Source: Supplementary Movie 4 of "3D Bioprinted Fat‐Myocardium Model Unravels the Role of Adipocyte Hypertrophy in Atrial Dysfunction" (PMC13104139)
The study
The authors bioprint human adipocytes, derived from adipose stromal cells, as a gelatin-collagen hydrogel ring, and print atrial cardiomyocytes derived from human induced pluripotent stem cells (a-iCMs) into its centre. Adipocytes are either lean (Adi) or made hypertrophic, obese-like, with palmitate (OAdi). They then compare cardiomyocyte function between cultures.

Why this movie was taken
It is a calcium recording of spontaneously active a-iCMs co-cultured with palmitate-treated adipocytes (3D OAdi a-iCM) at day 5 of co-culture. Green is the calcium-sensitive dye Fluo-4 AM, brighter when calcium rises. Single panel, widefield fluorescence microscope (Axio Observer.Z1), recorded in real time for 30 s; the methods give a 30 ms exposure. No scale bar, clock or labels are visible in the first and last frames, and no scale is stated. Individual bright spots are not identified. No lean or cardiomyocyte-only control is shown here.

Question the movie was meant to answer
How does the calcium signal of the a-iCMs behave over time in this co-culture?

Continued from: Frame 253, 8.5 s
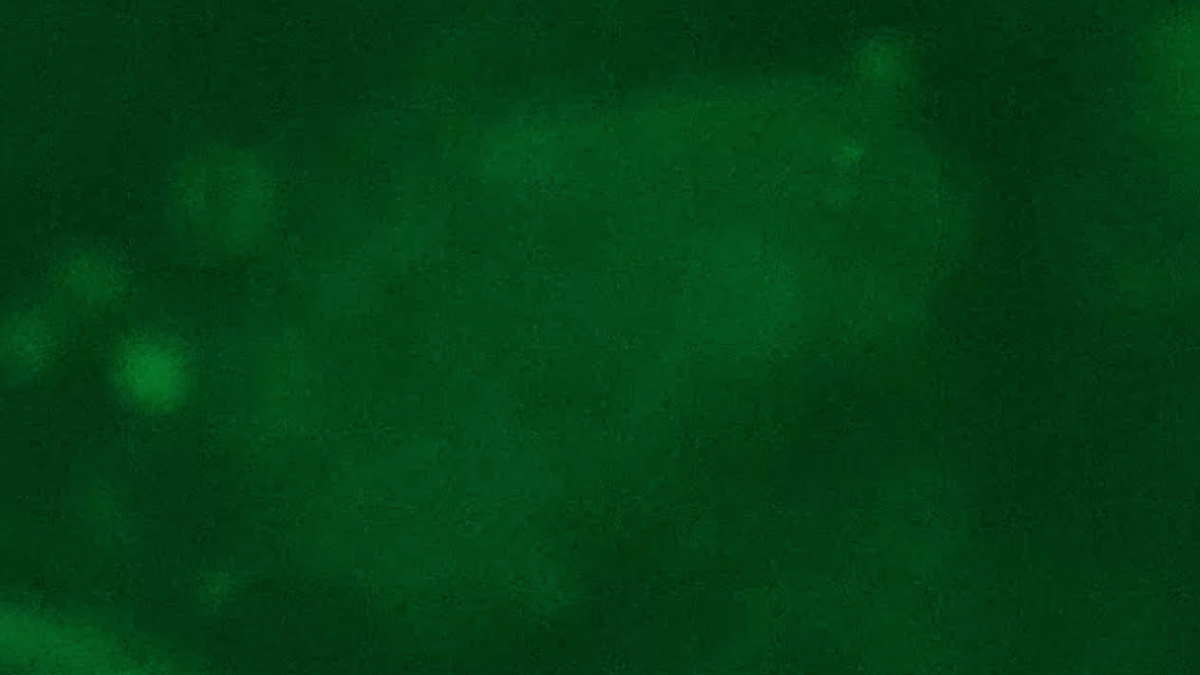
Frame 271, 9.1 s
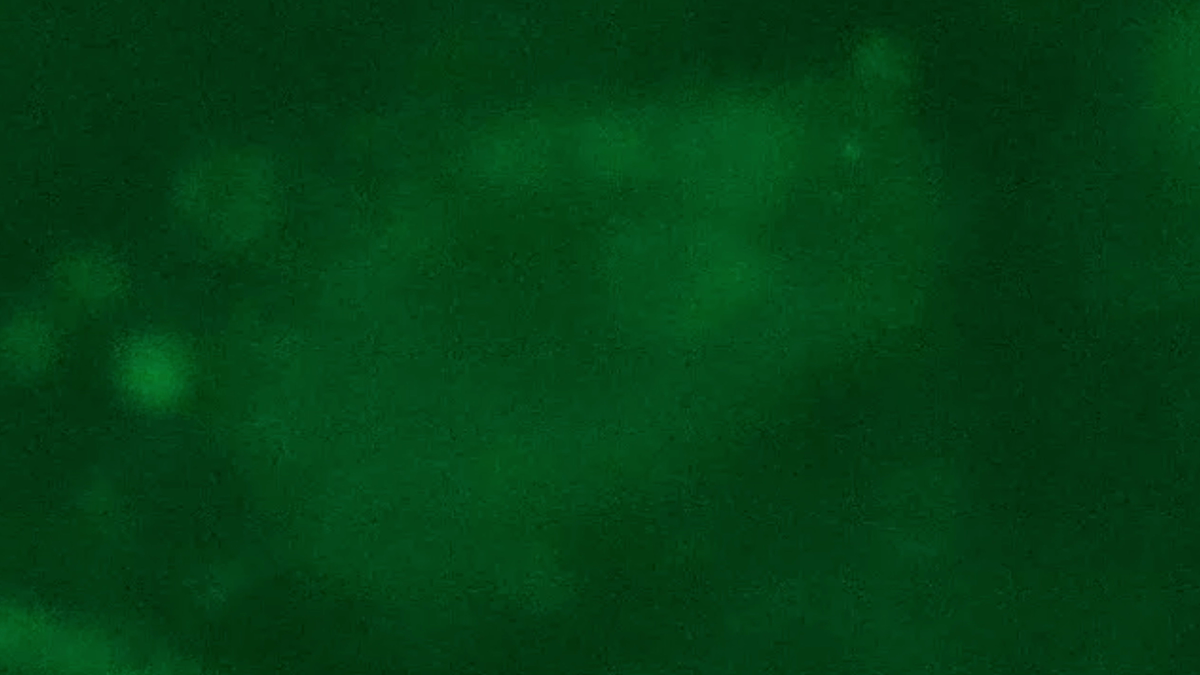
The cardiomyocyte aggregate completes the upstroke of its third transient and is already clearing calcium. The 8.5 s signal was only a partial rise: Fluo-4 stays at that level through 8.6 s, climbs across the whole mass to a peak at 8.7 to 8.8 s, then dims by 8.9 s and clearly further by 9.1 s.

The partial rise was uneven. The interior beside the inner cluster had reached about half of its peak at 8.5 s, but the upper margin and lower lobe only about a third. As in the first beat, the interior leads and the rest follows within less than 0.2 s, which fits rapid spread through coupled cells or faster release in the interior.

The interior also loses signal first, while the inner cluster and upper margin lag, so the regional difference survives the long pause. Removal starts about as promptly as before, suggesting that the irregularity lies mainly in beat initiation or delivery rather than in failing clearance. The peak rise is no larger than in the second beat, although the rest before it was twice as long, so extra refilling did not visibly enlarge this release; with images 0.2 s apart, a small gain could be missed.

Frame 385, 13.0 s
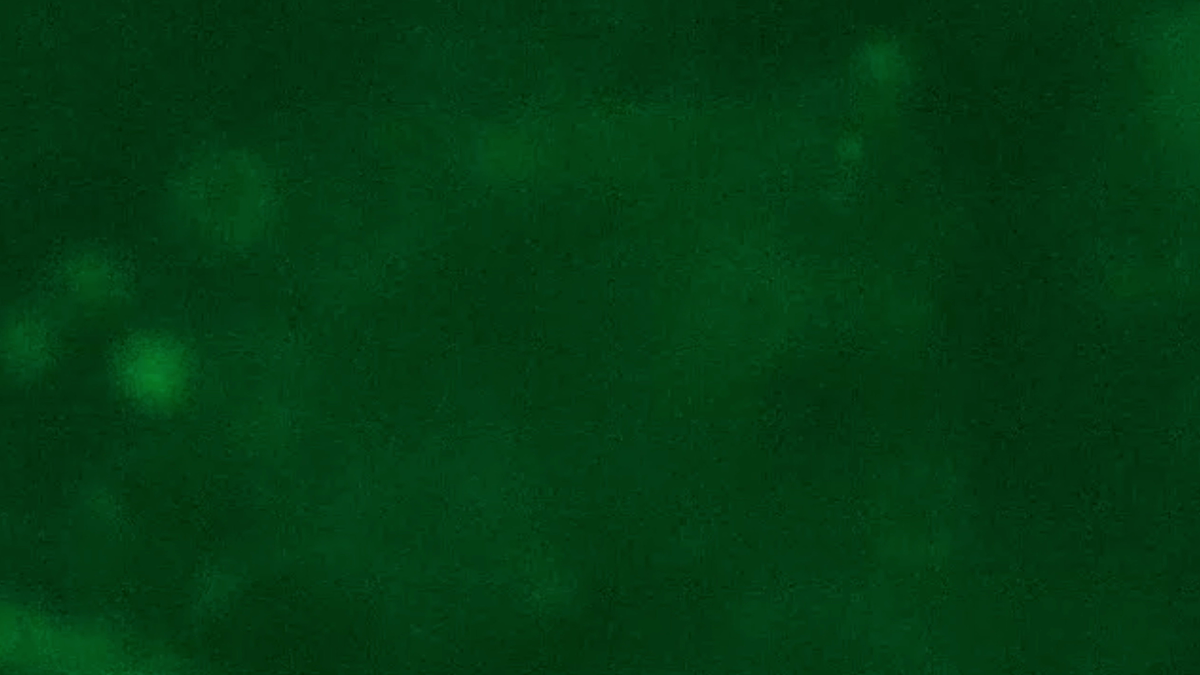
The cardiomyocyte aggregate clears its third transient, rests, then fires and clears a fourth. Fluo-4 signal is close to rest by 9.8 s and stays low until 11.4 s, rises partway across the whole mass from about 11.6 s, and peaks near 11.8 s. It is declining unevenly at 12.3 s and almost back to rest by 12.6 to 12.8 s. The third-to-fourth interval is therefore about 3.0 s, or 20 beats per minute.

The second interval was twice the first, as a skipped beat would give, but 3.0 s is not a multiple of 2.4 s. That weakens simple beat skipping as the whole explanation and favours variable pacemaker timing, although variable conduction block could look similar. Recovery within about 1.2 s of the upstroke again suggests that removal is not what limits the rhythm.

As the signal first rises the interior again leads, at about 60% of its peak against about half elsewhere. By 12.3 s it keeps about 30% of its rise while the inner cluster keeps about 60%, which favours slower removal or longer release in the cluster over thicker packing. The rounded bodies stay steady.

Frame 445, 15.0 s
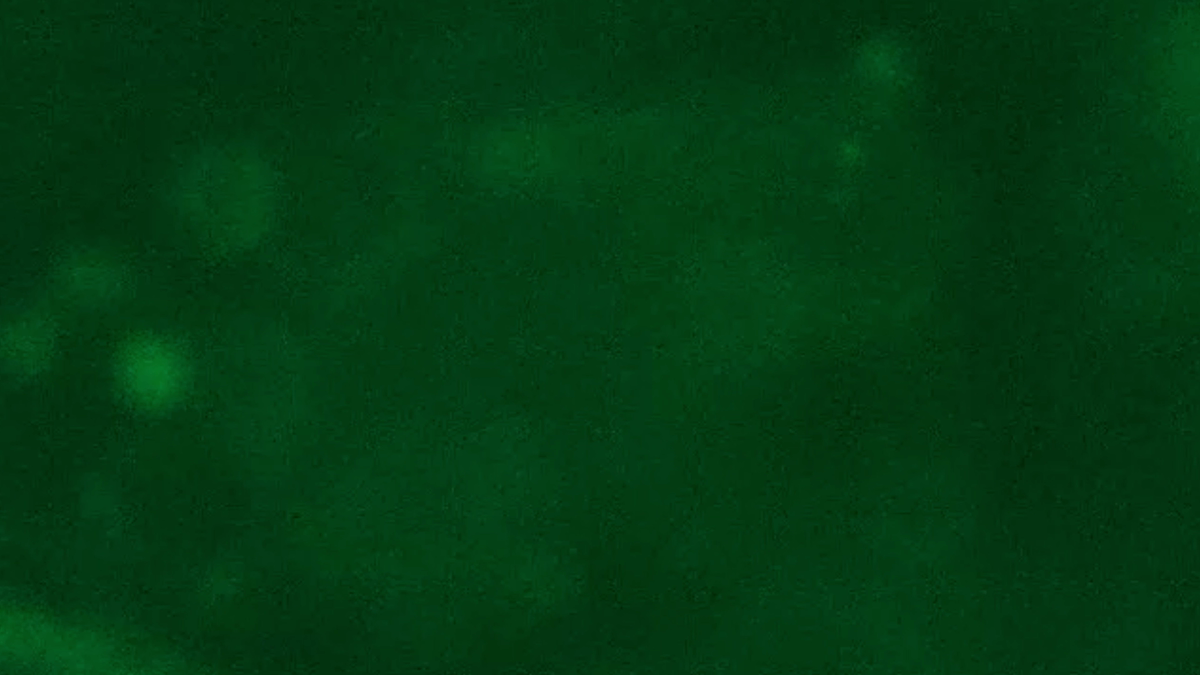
The cardiomyocyte aggregate stays in diastole for this whole interval, with no fifth whole-mass calcium transient. Fluo-4 signal across most of the mass stays flat from 13.0 to 15.0 s; the early interior site lifts slightly at 14.8 to 15.0 s, close to the noise, so it may or may not be the start of a beat. A release like the earlier ones would not slip between images 0.2 s apart, though a small or brief one could.

About 3.4 s have now passed since the fourth upstroke, which already exceeds the first interval and the third. The aggregate is therefore in another lengthened pause, so the one before the third beat was not an isolated lapse. Resting signal shows no upward drift; it has fallen by nearly a tenth since the start, but the rounded bodies and the background have fallen alike, as bleaching would cause. There is thus no sign of overload building between beats, although uncalibrated dye could miss a small rise. The pause more likely reflects slow or variable pacemaker drive, or failed impulse delivery, than incomplete calcium removal.

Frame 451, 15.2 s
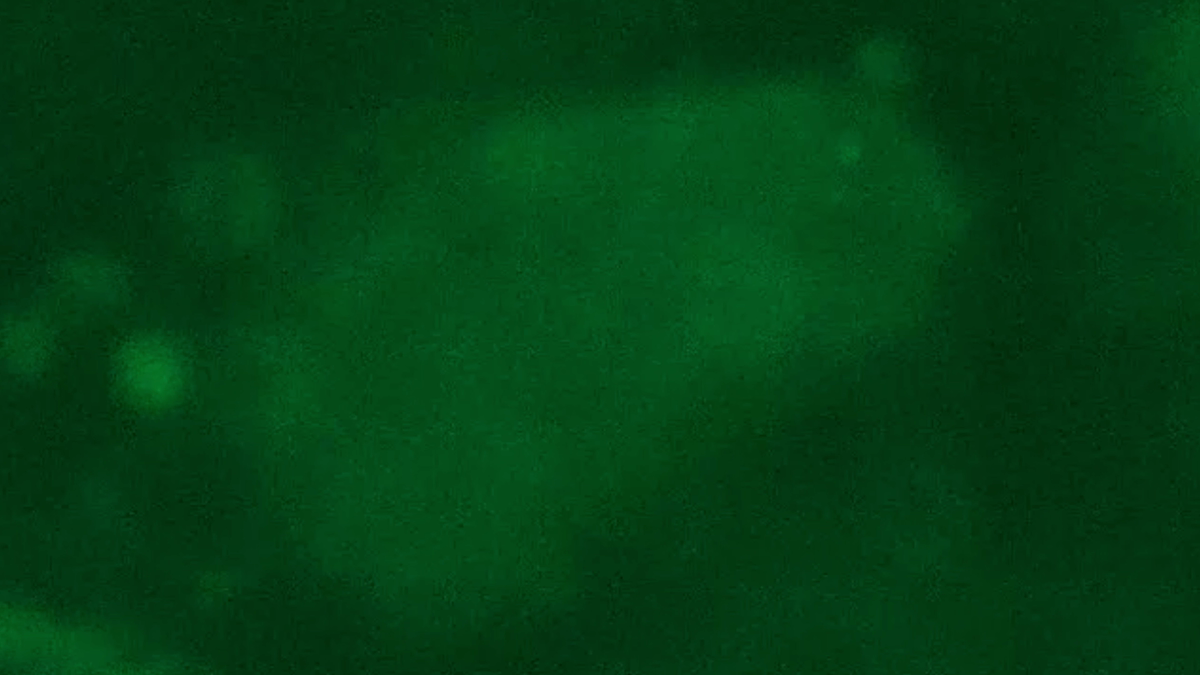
The cardiomyocyte aggregate ends its pause by firing a fifth spontaneous calcium transient. Fluo-4 signal stays near its diastolic level through 15.1 s, then rises across the whole mass by 15.2 s, about 3.7 s after the fourth upstroke, or 16 beats per minute. The four intervals, about 2.4, 4.9, 3.0 and 3.7 s, run short, long, short, less long. That could hint at alternating pacemaker timing or conduction, but four intervals cannot tell a pattern from random variation.

The same cells again respond together, so rapid spread through coupled cells still fits. The interior has already made about four fifths of its usual rise, the inner cluster about three quarters, and the upper margin and lower lobe about 70%, so the interior leads again. The cluster and upper margin look brighter only because they start from a higher resting signal; a slightly later release there, as well as slower removal, can contribute to their lingering signal. The peak may not yet be reached. The rounded bodies do not join in.

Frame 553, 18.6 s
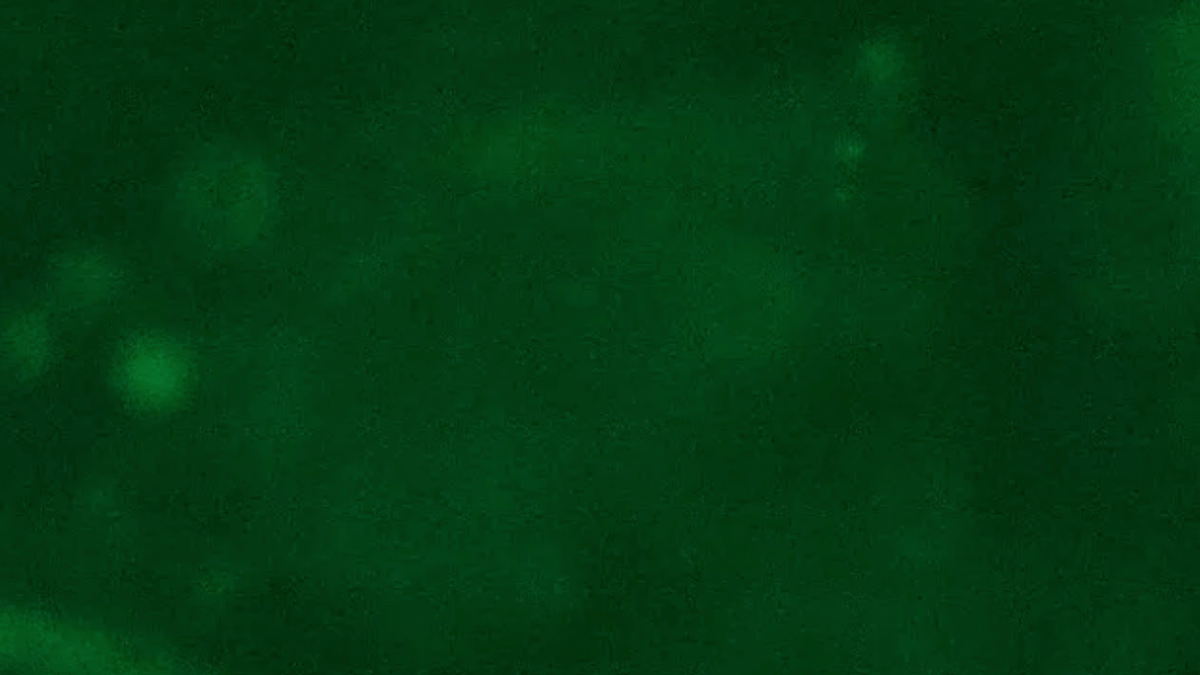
The cardiomyocyte aggregate clears its fifth calcium transient and settles into another long diastole. After a peak near 15.4 s, Fluo-4 signal has dimmed across much of the interior by 15.8 s, is near rest by 16.4 s apart from a trace along the upper margin, and stays flat from 16.9 to 18.4 s. Recovery therefore takes about 1.2 s, compatible with earlier beats, so removal, probably mainly by SERCA and the sodium-calcium exchanger, still keeps pace.

At 15.8 s the inner cluster keeps more than half of its rise and the interior about a quarter. A larger transient decaying at the same rate should not widen that gap, so slower removal or a longer release there gains support.

At 18.6 s the interior, the inner cluster and the far end of the aggregate lift slightly, by roughly a tenth of a full beat and clearly above noise, while the lower lobe barely changes. This may be the foot of another transient, but no full one has appeared in the 3.4 s since the upstroke. The short-long alternation I suggested would have predicted an earlier beat, so it weakens, favouring variable pacemaking or intermittent conduction. The rounded bodies stay steady.

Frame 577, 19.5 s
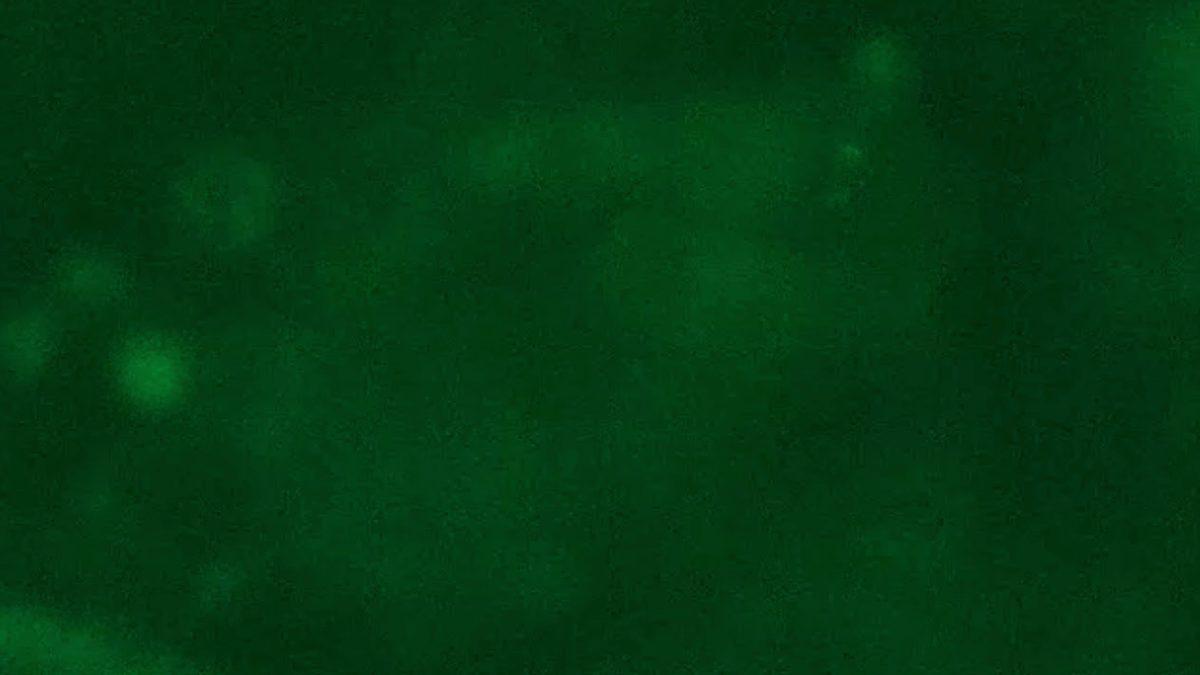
The cardiomyocyte aggregate fires a sixth spontaneous calcium transient and has nearly cleared it. After the slight lift at 18.6 s, Fluo-4 signal reaches its peak across the whole mass by 18.9 s, fades in the interior by 19.1 s, and leaves only a residue in the inner cluster and upper margin by 19.5 s. This interval is about 3.7 s, not short as alternation would predict, so that idea weakens further. The five intervals average about 3.5 s, or 17 beats per minute, and still favour variable pacemaking or intermittent conduction.

Near-recovery takes about 0.6 s in the interior and about 0.2 s longer in the cluster, close to earlier beats, so calcium removal stays repeatable while beat timing varies. Here the interior and the cluster peak in the same image, then by 19.3 s the interior keeps less than half of its rise while the cluster keeps about 70%. With no resolvable delay in the peak, slower local removal or a longer release explains this beat best, perhaps through less SERCA activity, though blur prevents a cell-level measurement. The rounded bodies remain steady.

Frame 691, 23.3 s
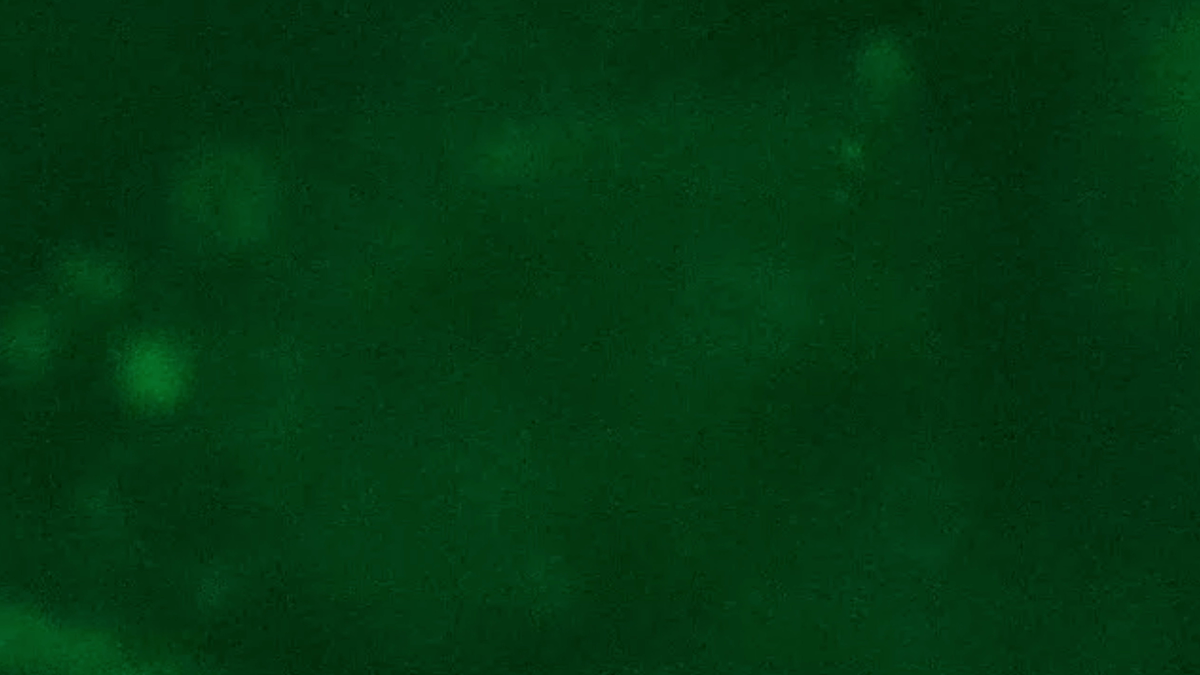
The cardiomyocyte aggregate finishes clearing its sixth calcium transient and enters another long diastole. The remaining Fluo-4 signal in the inner cluster is near rest by 20.1 s, and only a trace along the upper margin lingers before the signal goes flat through 23.3 s. The cluster therefore recovers within about 1.2 s of the upstroke, so any slower removal there is a modest lag that is over well before the next beat. The small spot that persists on the upper margin holds steady, fitting resting dye signal.

No seventh whole-mass transient appears in the 4.4 s since the upstroke. The early interior site brightens slightly at 21.5 s, about midway through this pause, but other spots fluctuate nearly as much, so a failed local release is possible and unproven. This pause already exceeds every earlier interval except the 4.9 s one. The aggregate has not repeated its 2.4 s interval, but so few beats cannot separate gradual slowing from random variation. Resting signal falls only as the background and rounded bodies do, with no upward drift, so slow pacemaker drive or failed impulse delivery remains likelier than calcium overload.

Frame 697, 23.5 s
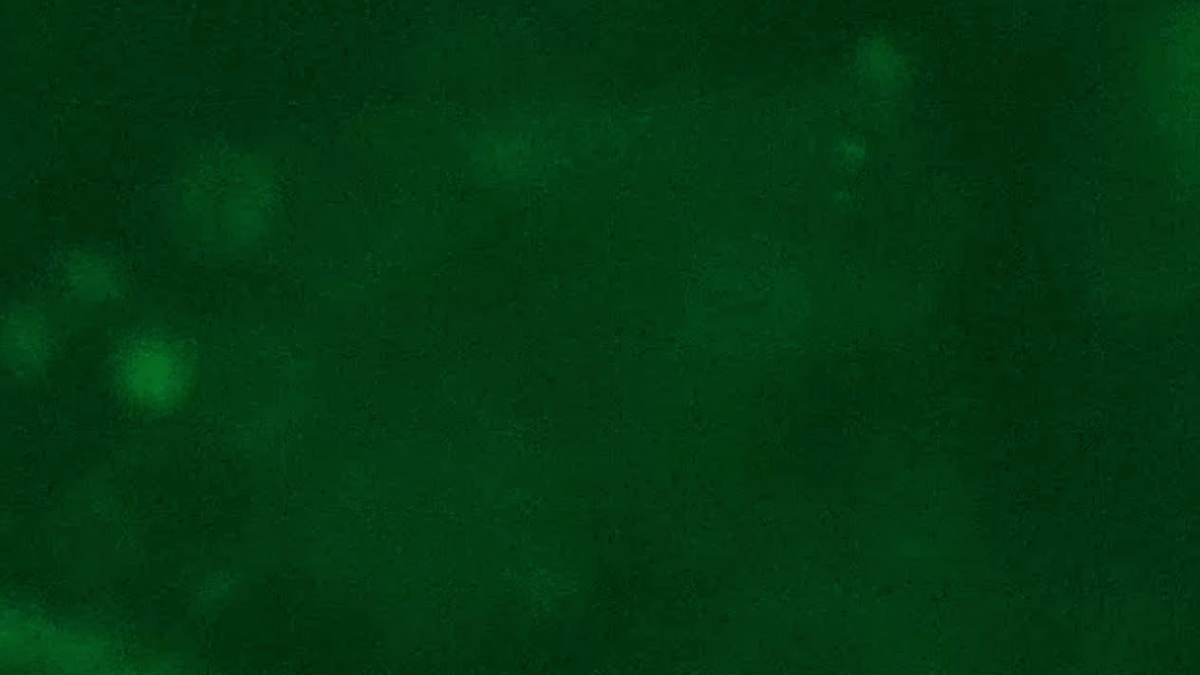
The cardiomyocyte aggregate is still in diastole, with no visible seventh transient by 23.5 s. Fluo-4 signal in the interior, inner cluster and upper margin changes no more between 23.3 and 23.5 s than neighbouring images normally flicker, and the rounded bodies are steady too. The pause has now reached about 4.7 s since the sixth upstroke, close to the 4.9 s record.

No broad rise in resting calcium is building ahead of the next beat, and the interior site that brightened just before the first two beats is quiet. In pacemaking cells generally, a late diastolic depolarisation, sometimes with small local calcium releases, leads up to threshold. Either could be happening here unseen, because Fluo-4 does not report voltage and blurred widefield signal would hide the smallest releases. This short interval therefore cannot separate slow pacemaker drive from failed impulse delivery.

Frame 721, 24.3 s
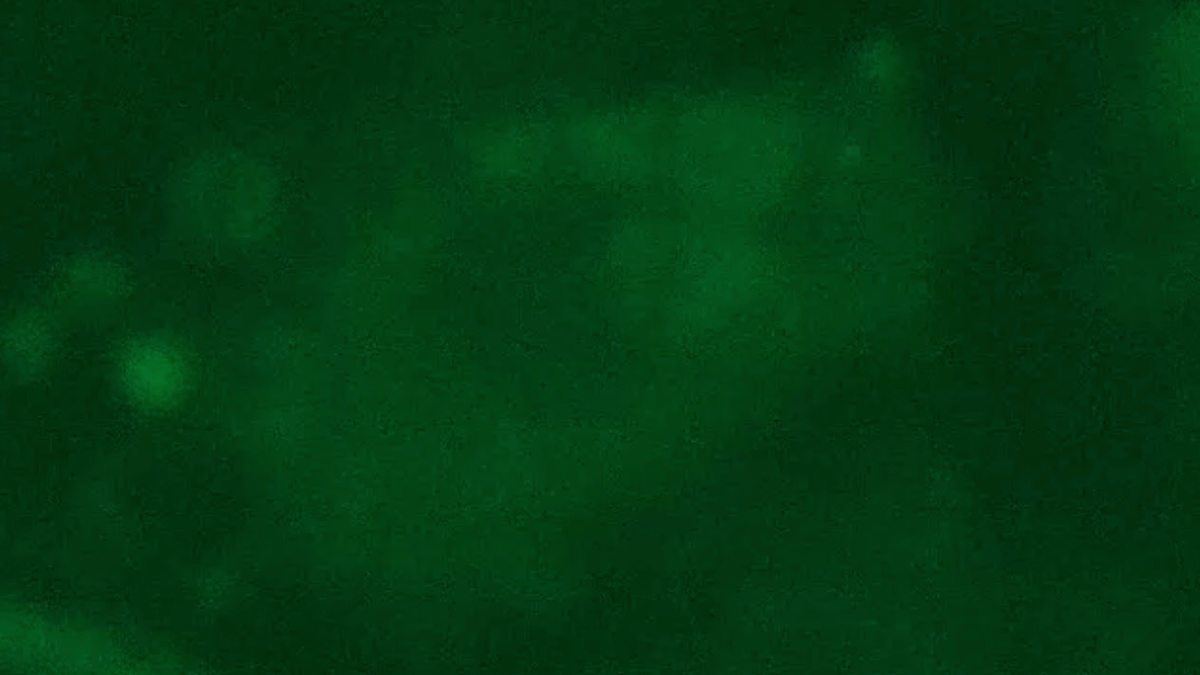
The cardiomyocyte aggregate ends its pause with a seventh spontaneous calcium transient and is partway through clearing it. Fluo-4 signal is diastolic through 23.6 s, rises across the whole mass by 23.8 s, peaks at 23.9 to 24.1 s, then falls, more steeply by 24.3 s. The interval since the sixth upstroke is about 4.9 s, equalling the longest. Six intervals now average about 3.8 s, or 16 beats per minute. Since the fourth beat they have tended to lengthen, so gradual slowing is possible, but random variation is not excluded.

The aggregate again responds as a unit, so coupling and releasable stores survive another long rest, and its peak is no larger than after shorter pauses. In the first image of the rise the interior beside the cluster is already at about four fifths of its peak, the cluster at about 70%, and the upper margin and lower lobe at about 60 to 65%.

Between 23.8 and 23.9 s, the inner cluster and upper margin keep brightening while the interior barely gains. A slightly later release could therefore add to any slower removal there. The rounded bodies stay steady.

